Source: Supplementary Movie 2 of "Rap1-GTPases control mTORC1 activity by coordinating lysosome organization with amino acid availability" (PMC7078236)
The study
The authors work in cultured human cells and ask how lysosomes and the growth-controlling kinase complex mTORC1, which is activated on the lysosome surface, respond to a shortage of amino acids, and whether the small GTPases Rap1A and Rap1B play a part.

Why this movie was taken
It is one of the control recordings, for comparison with cells depleted of Rap1A and Rap1B. U2OS cells stably expressing LAMP1-mCherry, which marks lysosomes (shown here as white on black), were transfected with a non-targeting control siRNA and placed in medium lacking all amino acids. Single panel, one fluorescence channel, filmed live on a Nikon Eclipse Ti microscope with a 60x oil objective at 37 °C and 5% CO2. One frame per minute; the printed clock gives minutes of amino acid starvation, from 15 to 147 min. There is no pre-starvation frame. Played at 8 frames per second. The first frame carries a scale bar, given as 10 µm.

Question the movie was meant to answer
How do the labelled lysosomes, and the cell containing them, behave over time without amino acids?

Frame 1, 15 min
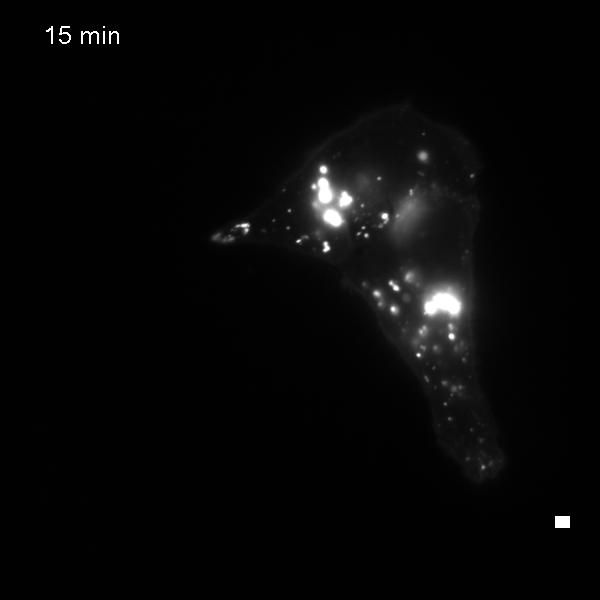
Lysosomes are degradative compartments and also the platform on which cells sense nutrients. When amino acids are plentiful, Rag GTPases recruit mTORC1 to the lysosome surface, where Rheb activates it to drive growth. In other work, total amino acid loss releases mTOR from lysosomes and, within about five hours in U2OS cells, moves peripheral lysosomes to the perinuclear region [PMC12849086], where they can fuse with autophagosomes. LAMP1-mCherry reports where lysosomal membrane is and how much has gathered there, but not mTORC1 activity or acidity. With Rap1A and Rap1B intact, this is the normal response for comparison with depleted cells.

At 15 min the spread outline, with a broad body and two arms, probably belongs to two cells pressed together: a faint LAMP1 line, probably plasma membrane, runs inward from a notch in the outline toward a hazy spot, with a dark, nucleus-sized area and a large lysosome cluster on each side. Many small puncta reach into both arms, including a bright group at the tip of the narrower one, so a substantial peripheral pool remains. Without a pre-starvation frame, the existing clusters cannot be credited to starvation, and saturation and blur hide whether each is one enlarged lysosome or several packed together.

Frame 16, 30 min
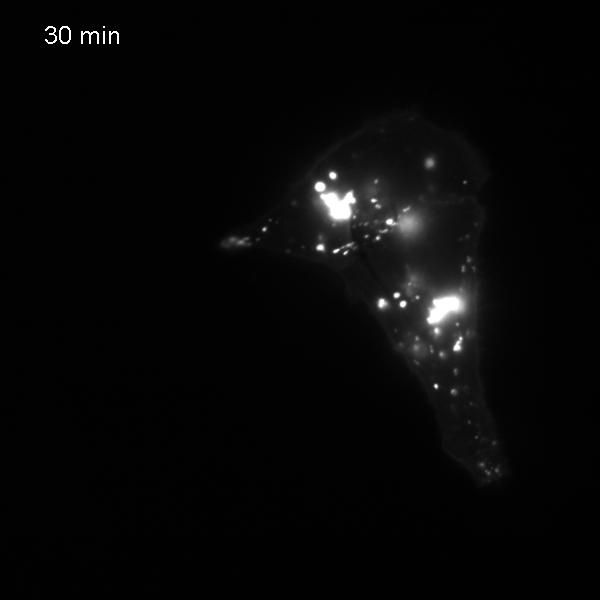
The narrow-armed cell is drawing lysosomes inward and packing its inner ones together, while its neighbour's broad arm still carries traffic both ways. In the cluster near the narrow arm, the separate rounded bodies come into contact between about 17 and 25 min and form one lobed mass. One large body first moves away, swings back to touch the mass by 27 min, then stands apart again at 30 min, so these are mobile organelles making reversible contacts. Tethering, fusion or overlap could explain the mass; saturation hides any membranes inside it.

Punctate LAMP1 signal in the narrow arm falls by nearly half as the bright lysosomes behind its tip slide inward. From about 26 to 28 min some of them, drawn out into a streak, run along the arm's edge to its base, where small lysosomes then line up in rows. Dynein on microtubules probably carries them. In the broad arm, a bright lysosome travels out to the tip by about 20 min and is back at mid-arm by 25 min, and puncta persist at the tip, so no clear clearance has begun there. The two large clusters remain apart, and both arms stay spread.

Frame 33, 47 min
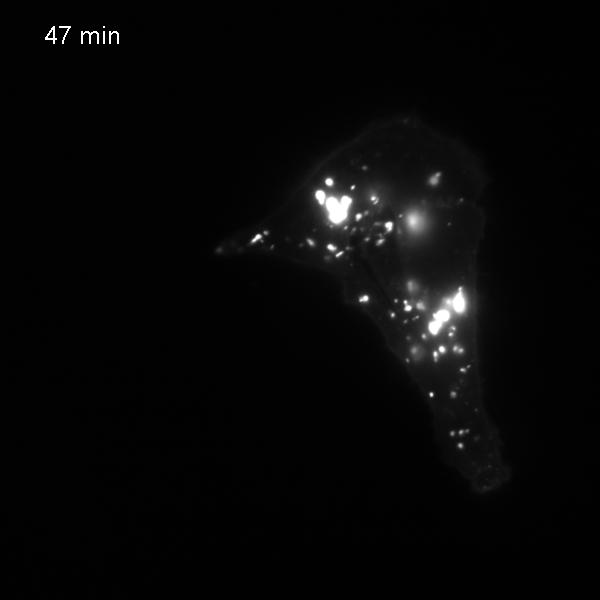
The lysosomes are being rearranged by competing forces, and in the broad arm the net movement is now outward. The cluster at the base of the broad arm stretches into a rod by 33 to 36 min, develops constrictions by 44 min, and by 47 min has opened into distinct bodies, one tapering to a point. That favours several tethered lysosomes over a single fused compartment, although fission is possible. Motors pulling along microtubules probably separate them. The opposite cluster keeps its lobed shape, and its neighbouring body stays at or near its edge.

Between about 37 and 43 min, bright lysosomes run from the near part of the broad arm into its outer half and park there in a small group, so punctate signal in that half roughly doubles by 47 min. Kinesin probably drives them, against the inward trend expected in starvation. The dim puncta at the extreme tip fade meanwhile. The narrow arm keeps losing signal until about 43 min, then regains a bright group behind its tip by 47 min. Many small lysosomes now lie around the opened cluster. Starvation has therefore not yet produced net gathering, and both arms remain spread.

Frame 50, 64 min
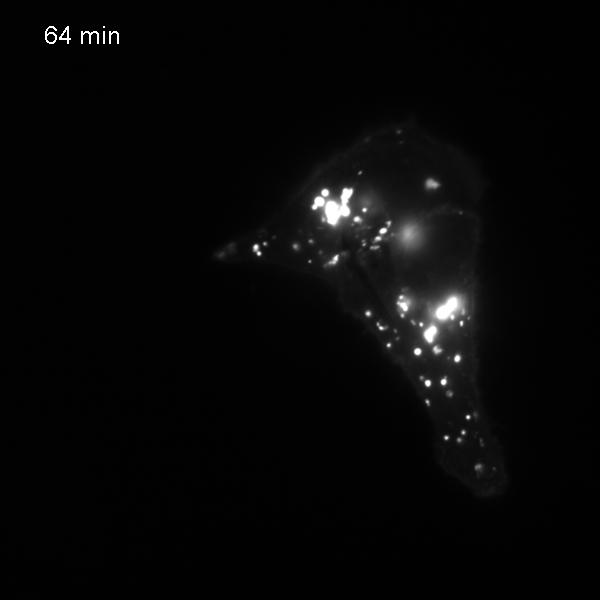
About an hour into starvation, the lysosomes are still exchanging partners, and the broad arm is filling rather than emptying. The lobed mass near the narrow arm starts to loosen by 50 to 55 min, as one lobe resolves into small rounded bodies, and at 64 min several stand beside a still-saturated core. As in the opposite cluster earlier, this fits lysosomes held together by tethers better than one fully fused compartment, though fission remains possible. At the broad arm's base, the middle body parts from its lower neighbour and joins the upper one by about 53 min, a pairing that lasts.

Bright, rounded lysosomes accumulate in the near part of the broad arm, bringing its punctate signal to about twice its 47 min level. At least some come from the cluster side: one that lay just below the cluster moves out between 49 and 53 min, and others that flanked it follow by about 59 min, probably on kinesins. Another lysosome travels to the outer arm around 60 to 64 min, and one reappears at the tip, so the earlier withdrawal there was not lasting. The narrow arm keeps its group, and both arms stay spread.

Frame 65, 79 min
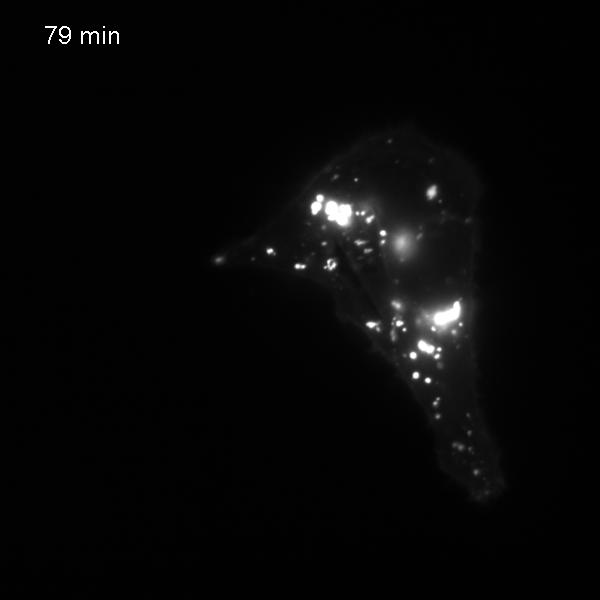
About 75 min into starvation, the inner lysosomes are being packed more tightly while those in the arms still travel both ways. The mass near the narrow arm reverses its earlier loosening: its upper lobe settles onto the core between about 71 and 77 min, leaving a compact block with smaller bodies beside it. The pair at the broad arm's base closes into a continuous rod by 69 min, then becomes a hooked shape by 79 min. Such repeated joining and reshaping fits reversible tethering with motor pulling, although saturation still hides any fusion.

In the narrow arm, the bright group behind the tip moves toward the body between 66 and 68 min and appears there as a bright pair, probably carried by dynein. From about 76 to 79 min another lysosome moves outward, suggesting kinesin transport remains active, and the tip brightens again. The broad arm now loses the bright signal it had built up: both halves fall to roughly half of their 63 min level, although several bright bodies stay in the near part. Inward movement is therefore beginning to win, but both arms stay spread.

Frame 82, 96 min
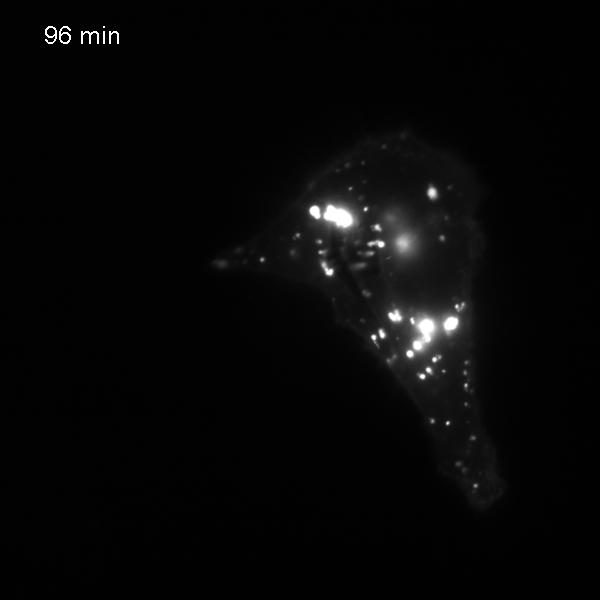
By about 95 min lysosomes from the near part of the broad arm have been drawn in against the inner cluster, while that cluster opens and closes repeatedly. Its hooked rod splits at 80 min and closes by 81 min, stands parted from about 88 to 93 min, touches again at 94 to 95 min, and is apart once more at 96 min. Such quick cycles favour reversible contacts over a single division. At 96 min one rounded body stands apart, while the other heads a chain formed with lysosomes that lay farther down the arm at 79 min. Dynein probably brought these inward, and tethers may hold the chain, but contact alone does not show fusion. Nearby, scattered dim lysosomes become a brighter group, although focus could contribute.

The mass near the narrow arm makes a similar contact: its neighbour joins by 84 to 85 min and parts by 90 min, while the core stays intact. The lysosome that was moving outward in the narrow arm splits off a partner at 81 min and runs into the tip by 83 min; the tip brightens until about 86 min, then dims as lysosomes leave it. Small puncta line one edge of the broad arm by 96 min and others persist at its tip, so gathering remains incomplete and both arms stay spread.

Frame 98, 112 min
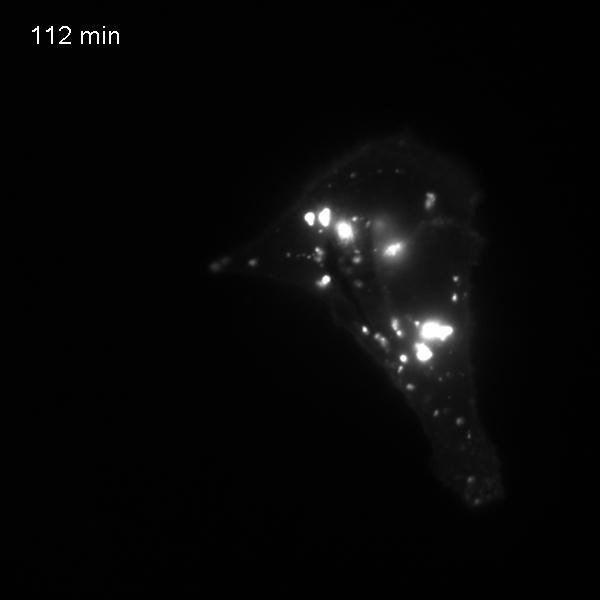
Nearly two hours into starvation, lysosomes gather at the broad arm's base while the opposite cluster comes apart. The rounded body that stood alone at 96 min rejoins its partner by 99 min. The chain beside it loosens into small bodies, then collapses into a second compact mass as nearby small lysosomes disappear from the near arm, and another body joins by about 107 min. Net inward transport and tethering probably drive this; saturation hides any fusion.

Around 106 to 109 min, a thin extension with a bright end projects from the upper mass toward the far side of the dark nuclear area. At 110 min it is gone and a separate punctum lies just beyond where its end was, on a path that other small lysosomes already followed from 97 min. A lysosome was probably pulled away, or a tubule pinched off, but this does not establish lysosome reformation.

The long-compact core near the narrow arm divides between 107 and 112 min, again favouring a reversible assembly, though fission is possible. Meanwhile a small group of lysosomes reaches the hazy juxtanuclear spot from about 104 min and merges into it by 112 min, perhaps at a microtubule-organising region. Puncta persist at both tips, and the arms stay spread.

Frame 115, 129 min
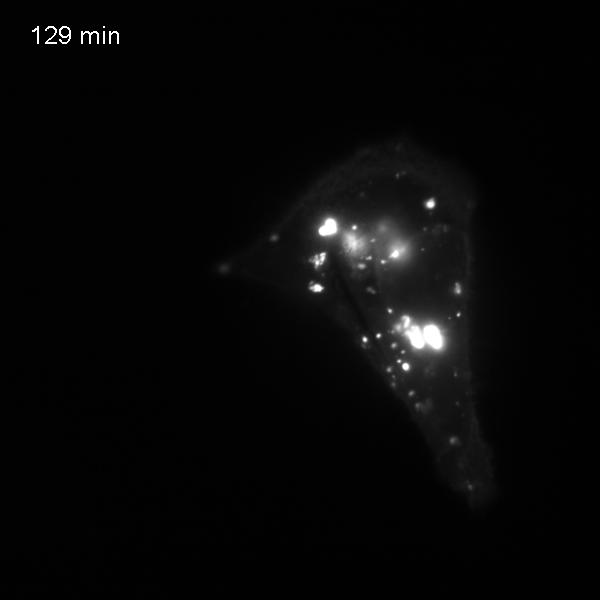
Two hours into starvation, the inner lysosomes are consolidating again while the arms hold fewer. Near the narrow arm, two bodies that stood apart at 112 min rejoin by 113 min and stay a compact, lobed pair, so the recent division there was partly reversible. The third body becomes hazy and granular, either dispersing into smaller lysosomes or leaving the focal plane.

At the broad arm's base, the lower mass loosens into smaller bodies and shifts up against the upper mass at about 116 min, and by 123 min has regrouped into a rounded body. The two stand apart, touch briefly at 127 min and almost touch again at 129 min, with small lysosomes gathering beside them. Tethering and motor pulling probably explain this remodelling; saturation still hides any fusion.

The broad arm shows inward transport directly: a bright lysosome that reached the tip by 116 min turns back at 117 min and travels steadily toward the body, covering roughly a third of the arm by 129 min, probably by dynein. Little remains behind it at the tip, and only dim puncta stay in the narrow arm's end. The arms remain extended, although the broad one's end looks slightly narrower and leaves thin trailing strands, perhaps retraction fibres.

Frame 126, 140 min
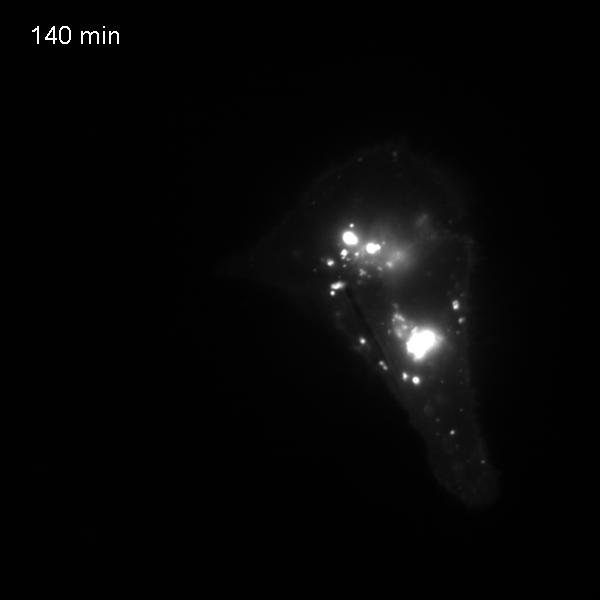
By 140 min the inner lysosomes are packed more tightly, still around two centres, one on each side of the LAMP1 line between the two probable cells. At the broad arm's base, the two masses touch by 130 min and become one lobed mass, which stays joined and is compact at 140 min. This fits renewed tethering, with fusion possible but hidden by saturation. Some neighbouring small lysosomes disappear from view and may have joined it.

The lobed pair near the narrow arm rounds up by 133 min, then elongates and moves against the granular hazy body beside it by 135 min, probably drawn inward by dynein. A group of puncta at the narrow arm's base also ends up closer in. At 140 min two bright bodies stand where the elongated one met the haze; because focus shifts abruptly between 139 and 140 min, the second may be the hazy body seen sharply rather than a newly divided piece.

In the narrow arm, one lysosome moves in to the base between about 130 and 133 min and the tip's glow fades by about 137 min, before that focus shift, which supports net inward transport. Few bright lysosomes remain in the broad arm, and the most visible one has stopped partway along it. The broad arm's end shows no continued narrowing, and both arms remain extended.

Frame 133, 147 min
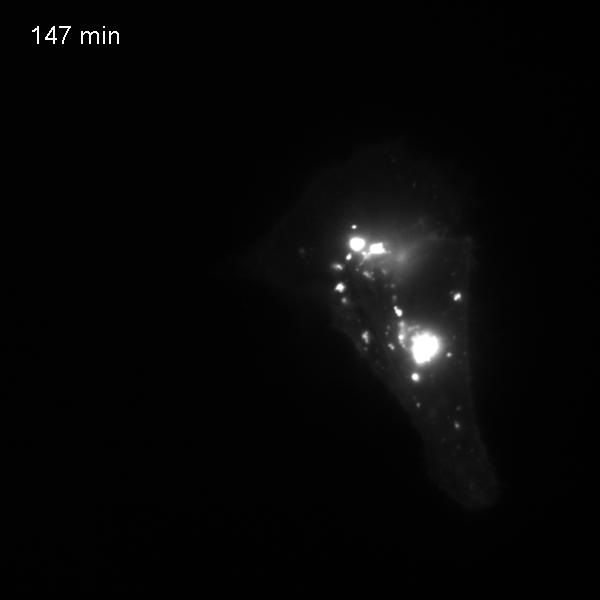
At the end of the recording, almost two and a half hours into starvation, most of the LAMP1 signal sits in two inner groups, probably one per cell, that still exchange small lysosomes with their surroundings. The mass at the broad arm's base stretches sideways by 142 min, then rounds up by 147 min, so its parts can still shift. A small lysosome from farther down the arm reaches its edge by 145 min and is no longer separate at 147 min, having docked, fused or slipped behind it. Meanwhile another leaves its opposite side and stops partway toward the other group, probably carried along microtubules. In that group, a small body joins one of the two bright bodies by 145 min, while the two draw slightly closer but remain distinguishable.

The two probable cells now look more separate: the line between them meets the outline at a sharp corner, and the neighbour's rim ends above it in fine spikes.

Compared with 15 min, the peripheral pool is much reduced. The broad arm, still sharp, holds only a few puncta, supporting net inward gathering; the narrow arm shows one dim punctum, but it is out of focus, so its clearance cannot be judged here. Neither cell has rounded up.

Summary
Lysosomes degrade cell material and host mTORC1, which amino acid loss inactivates. In other work, total amino acid starvation moves U2OS lysosomes to the perinuclear region within about five hours [PMC12849086], where they can meet autophagosomes. LAMP1-mCherry reports lysosomal membrane position, not mTORC1 activity or acidity.

The outline probably contains two cells in contact, each with a large inner lysosome group, plus many small lysosomes in both arms at 15 min. The arms did not empty steadily. The narrow arm lost lysosomes until about 43 min, refilled by 47 to 65 min, and declined again after about 85 min. The broad arm gained bright lysosomes by outward transport from about 37 to 64 min, then lost them. The inner groups repeatedly joined and opened throughout: the broad-arm group separated by 47 min, the other loosened by 64 and recompacted by 79, and both were remodelled between 80 and 129 min. Opposing microtubule motors and reversible tethers probably explain this.

From about 130 min the masses at the broad arm's base stayed joined, and from 135 min the opposite group moved inward. By 147 min most signal lay in two inner groups, few lysosomes remained in the broad arm, and both arms were still extended.

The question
The movie answers it partly. Without amino acids, lysosomes first keep moving both ways, and net gathering becomes clear only after about an hour; it is slow, incomplete and reversible. The 47 and 64 min frames show the broad arm filling, the 96 and 129 min frames its emptying, and the 15 and 147 min frames the net change. Neither cell shrinks or rounds markedly. In the authors' other control recording, lysosomes in several cells condense into one tight hub per cell over 90 to 217 min, so this one shows a weaker or earlier stage of that response.

Starvation cannot be proved as the cause, because there is no fed cell or pre-starvation frame and only one or two cells are shown. Total and diffuse LAMP1 signal stay nearly constant, so bleaching is unlikely to explain the loss of puncta. A focus shift at 139 to 140 min blurs the narrow-armed cell, so its last clearance is uncertain, but both arms had declined before it. Saturation hides fusion. Rap1's role requires the depleted cells.

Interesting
1. The two lysosome hubs never merge, probably because they lie in two cells: a LAMP1 line separates them, with a dark, nucleus-sized area on each side and, late on, a visible cleft. One cell with two organising centres remains possible. Labelling nuclei, plasma membrane and pericentrin would decide it.

2. Large lysosomal bodies join and separate over minutes, sometimes within one or two. Reversible tethering is likely, but cycles of fusion and fission remain possible. Unsaturated super-resolution imaging, with two dextrans loaded into separate lysosome sets by photoconversion or cell fusion, would show whether contents mix; knocking down tethering factors would test the mechanism.

3. A wave of outward transport fills the broad arm during the first hour, before inward movement wins. The movement is clear, its cause a guess: starvation may shift the balance from kinesin to dynein only slowly, for instance through the adaptor TMEM55B, whose recruitment of JIP4 drives dynein-dependent transport in other work [PMC5691037]. Tracking fed and starved cells, with and without TMEM55B, would test it.

4. A diffuse LAMP1 haze lies at the inner end of the line between the cells from 15 min, and lysosomes merge into it from about 104 min. It could be Golgi holding newly made LAMP1, a pericentrosomal lysosome pool, or simply out-of-focus lysosomes. Confidence is low. Z-stacks with Golgi and centrosome markers would distinguish these.

